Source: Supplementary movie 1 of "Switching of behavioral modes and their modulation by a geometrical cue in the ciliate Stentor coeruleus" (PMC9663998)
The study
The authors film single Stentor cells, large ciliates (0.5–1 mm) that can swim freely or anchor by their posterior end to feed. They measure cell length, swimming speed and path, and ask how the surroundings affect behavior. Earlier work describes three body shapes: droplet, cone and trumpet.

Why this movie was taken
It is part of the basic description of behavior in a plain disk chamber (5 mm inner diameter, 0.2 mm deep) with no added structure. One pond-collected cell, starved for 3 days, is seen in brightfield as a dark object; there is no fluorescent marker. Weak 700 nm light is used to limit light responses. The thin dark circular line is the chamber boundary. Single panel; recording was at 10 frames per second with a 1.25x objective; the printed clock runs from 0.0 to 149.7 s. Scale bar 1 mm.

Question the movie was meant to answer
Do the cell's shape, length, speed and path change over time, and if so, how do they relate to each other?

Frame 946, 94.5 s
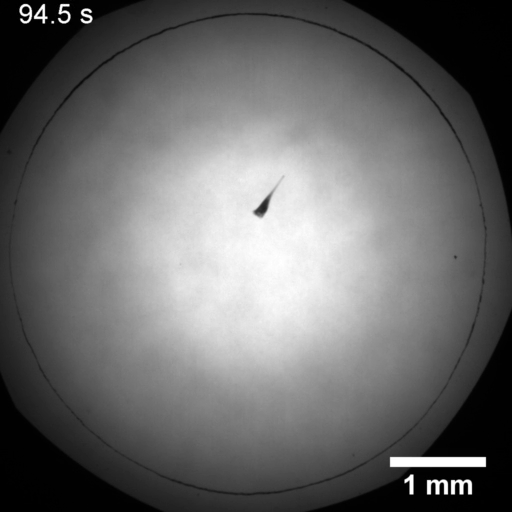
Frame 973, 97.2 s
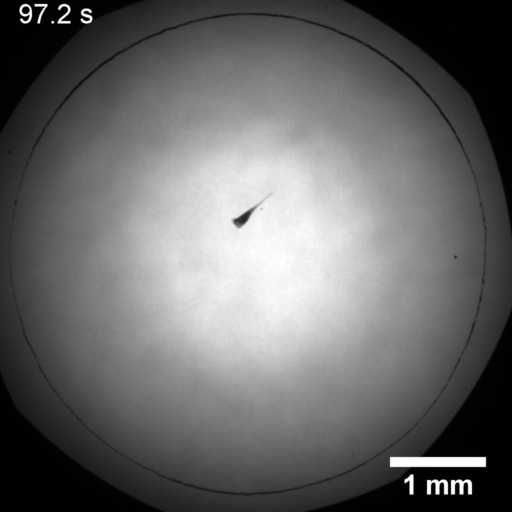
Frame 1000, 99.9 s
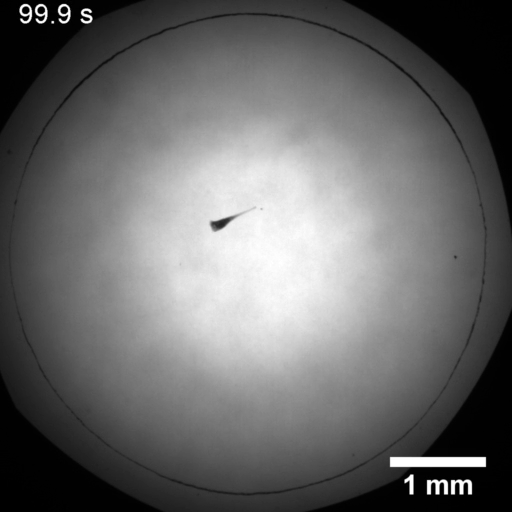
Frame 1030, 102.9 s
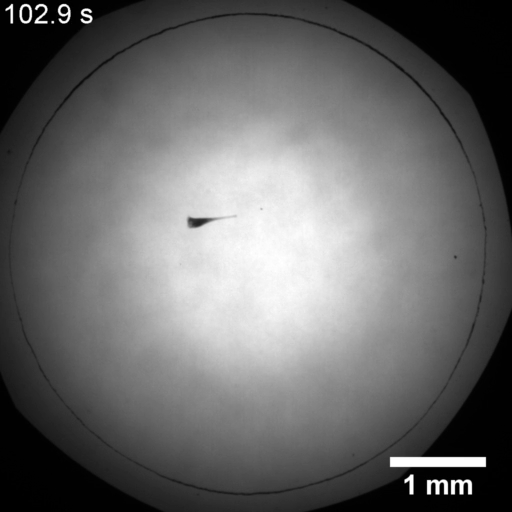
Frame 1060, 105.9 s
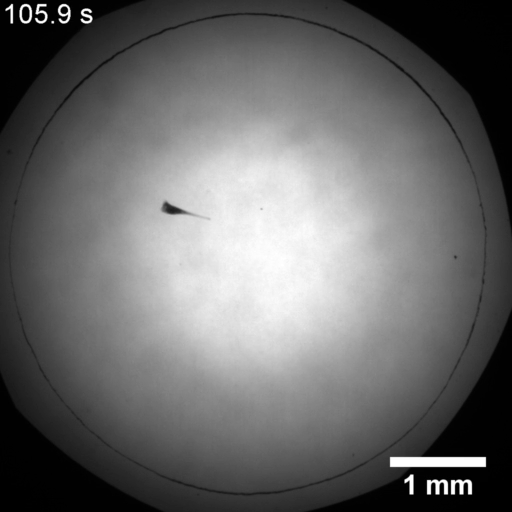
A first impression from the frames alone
Slow swimming recurs in the same part of the chamber: both slow glides fall on the inner leg of the loop and the recovery on the outer leg. The notes treat the slow glide as an internal state the cell re-enters. The frames suggest it may be tied to place. The cell slows at about 90-93 s as it enters the bright central area, stays near 0.08-0.1 mm/s until about 106 s, and regains 0.18-0.2 mm/s in the dimmer outer zone (115-124 s). It slows again at about 125-128 s as it heads back in, and at 149.7 s it is still slow close to where it was slow at about 105 s. On the earlier loop the inner leg (about 64-72 s) was also somewhat slower than the outer leg (about 0.16 versus 0.2 mm/s), so the effect grew with time. Candidate causes are a residual light response despite 700 nm light, a shallower or bowed centre that increases surface drag, or a chemical residue. An internal cycle that happens to match the loop period is also possible. The first stop near 23.7 s was close to the wall, so place cannot explain every slowdown.

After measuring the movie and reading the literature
A circling Stentor slows twice on inner legs
One trumpet-shaped Stentor swimming in circles halved its speed twice, both times while heading toward the chamber middle, but the two drops began at different radii and brightness levels, and two events in one cell cannot show whether place is the cause.

Untested first: whether place causes the slowing. That needs the lamp or chamber shifted, the depth measured, or many laps per cell; none can be done here. There are two strong slow glides in one cell.

What is seen. Speed was 0.213 mm/s on the outer leg at 76-86 s, 0.086 at 93-103 s, 0.184 at 116-123 s and 0.089 at 127-137 s. The lamp was steady and no frames were duplicated. Both strong drops (2 of 2) fell on inbound legs, and so did a weaker one, making 3 of 3 after 56 s. If drops were independent of place, that would happen by chance about once in eight.

What counts against a tie to place. The drops began at radii of 0.78 and 1.47 mm and grey levels of 230 and 159. At one brightness the cell swam at 0.17-0.19 mm/s on three crossings and 0.08-0.09 on three later ones. Only 2 of 5 outbound legs ended faster, and the second glide sped up again while still heading inward. The correlation of 0.81 from 57 s falls to about 0.5 (p about 0.1) when earlier frames are included, although those include the cone-to-trumpet change and a wall stop. A simple light threshold or bowed centre fits poorly.

What counts for it. After 57 s the cell first entered one lower-right region at about 91 s and was slow both times it passed there. A local patch is the main rival.

Body rotation fell with speed, loop radius stayed near 0.8 mm and length showed no step. Flow is excluded. Lower ciliary drive fits, but greater drag would look similar and cilia are not resolved.

The source paper already plots repeated fast-slow dips in trumpet cells, most clearly in Supplementary Figure 8, where by eye all 10 of 10 cells with a slow elongated phase show them. It does not comment on them or map speed to place. Some are near-regular, about 40 s apart, close to the 34.5 s here; that suits an internal cycle or a once-per-lap effect equally. Another study reports intermittent body-cilia beating in regenerating Stentor.

My reading: speed alternation within the trumpet state is real and of a kind the paper plots; its coincidence with the inner leg is more likely chance than place, but the evidence does not decide.

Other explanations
1. Fixed local patch (residue, mucus, shallower gap), about 23%. Test needed: chamber depth or many laps; cannot be run. For: the 0.13 mm/s crossings (2.97, 2.02), (1.62, 1.95), (3.35, 1.38) mm could border one region; after 57 s the cell first entered it at about 91 s and was slow both times near (2.4, 2.37) mm. Against: slow recovery; speed rose while still going inward at 135-142 s; the cell crossed an edge near (3.4, 1.6) at 44-45 s at 0.33-0.35 mm/s without an abrupt drop, though shorter and in transition then.
2. Light response to the bright centre, about 7%. Test needed: shift the lamp; cannot be run. Against: drops at 230 and 159 grey levels; two-fold different speeds at equal grey level; steady 0.166 mm/s in 62-72 s at up to about 220. 700 nm was chosen to reduce photoresponse. Not excluded: sensitisation over laps.
3. Radial effect such as a bowed chamber, about 6%. Against: drop radii 0.78 and 1.47 mm; speeds at 1.25 mm radius 0.165, 0.163, 0.219, 0.126, 0.100; radius or brightness fits from one loop fail on the other (R2 -1.15 to -5.85), partly from level shifts.
4. Posterior tip dragging on glass, about 7%. No shape step, but contact cannot be seen.
5. Flow or drift, under 2%: rotation halves too and slip does not vary with heading.

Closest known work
Nearest: PMC9663998 (opened, source). Same cell; plots slow trumpet circling and, in other cells, repeated speed dips; does not relate speed to place. New here: only that in this 1 cell 2 of 2 strong drops were inbound, that they shared neither radius nor brightness, and that curvature and length held.
PMC7017328 (passages opened): intermittent body-cilia beating in regenerating Stentor, also in unadhered cells; no circling speed or place.
PMC9683786 (passages opened): algae in circular traps switch motility states and speed against radius was tabulated; other organisms.
Not opened: PMC11588070 (Euglena, abstract). Iwatsuki 1992, cited by the source, was unavailable; from memory it reports faster swimming in brighter light, a lead only.

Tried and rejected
Lamp or frame artefact: rejected. Length change as cause: rejected; 0.08-threshold length jumps were a fading tail. Flow: rejected. Anterior widening: unusable, tracks background brightness. Common radius or brightness threshold: not supported. My first version argued that dips in cell 8 look irregular and so favour spontaneous bouts; Supplementary Figure 8, opened afterwards, shows near-regular dips in some cells, so that argument is withdrawn as general evidence.

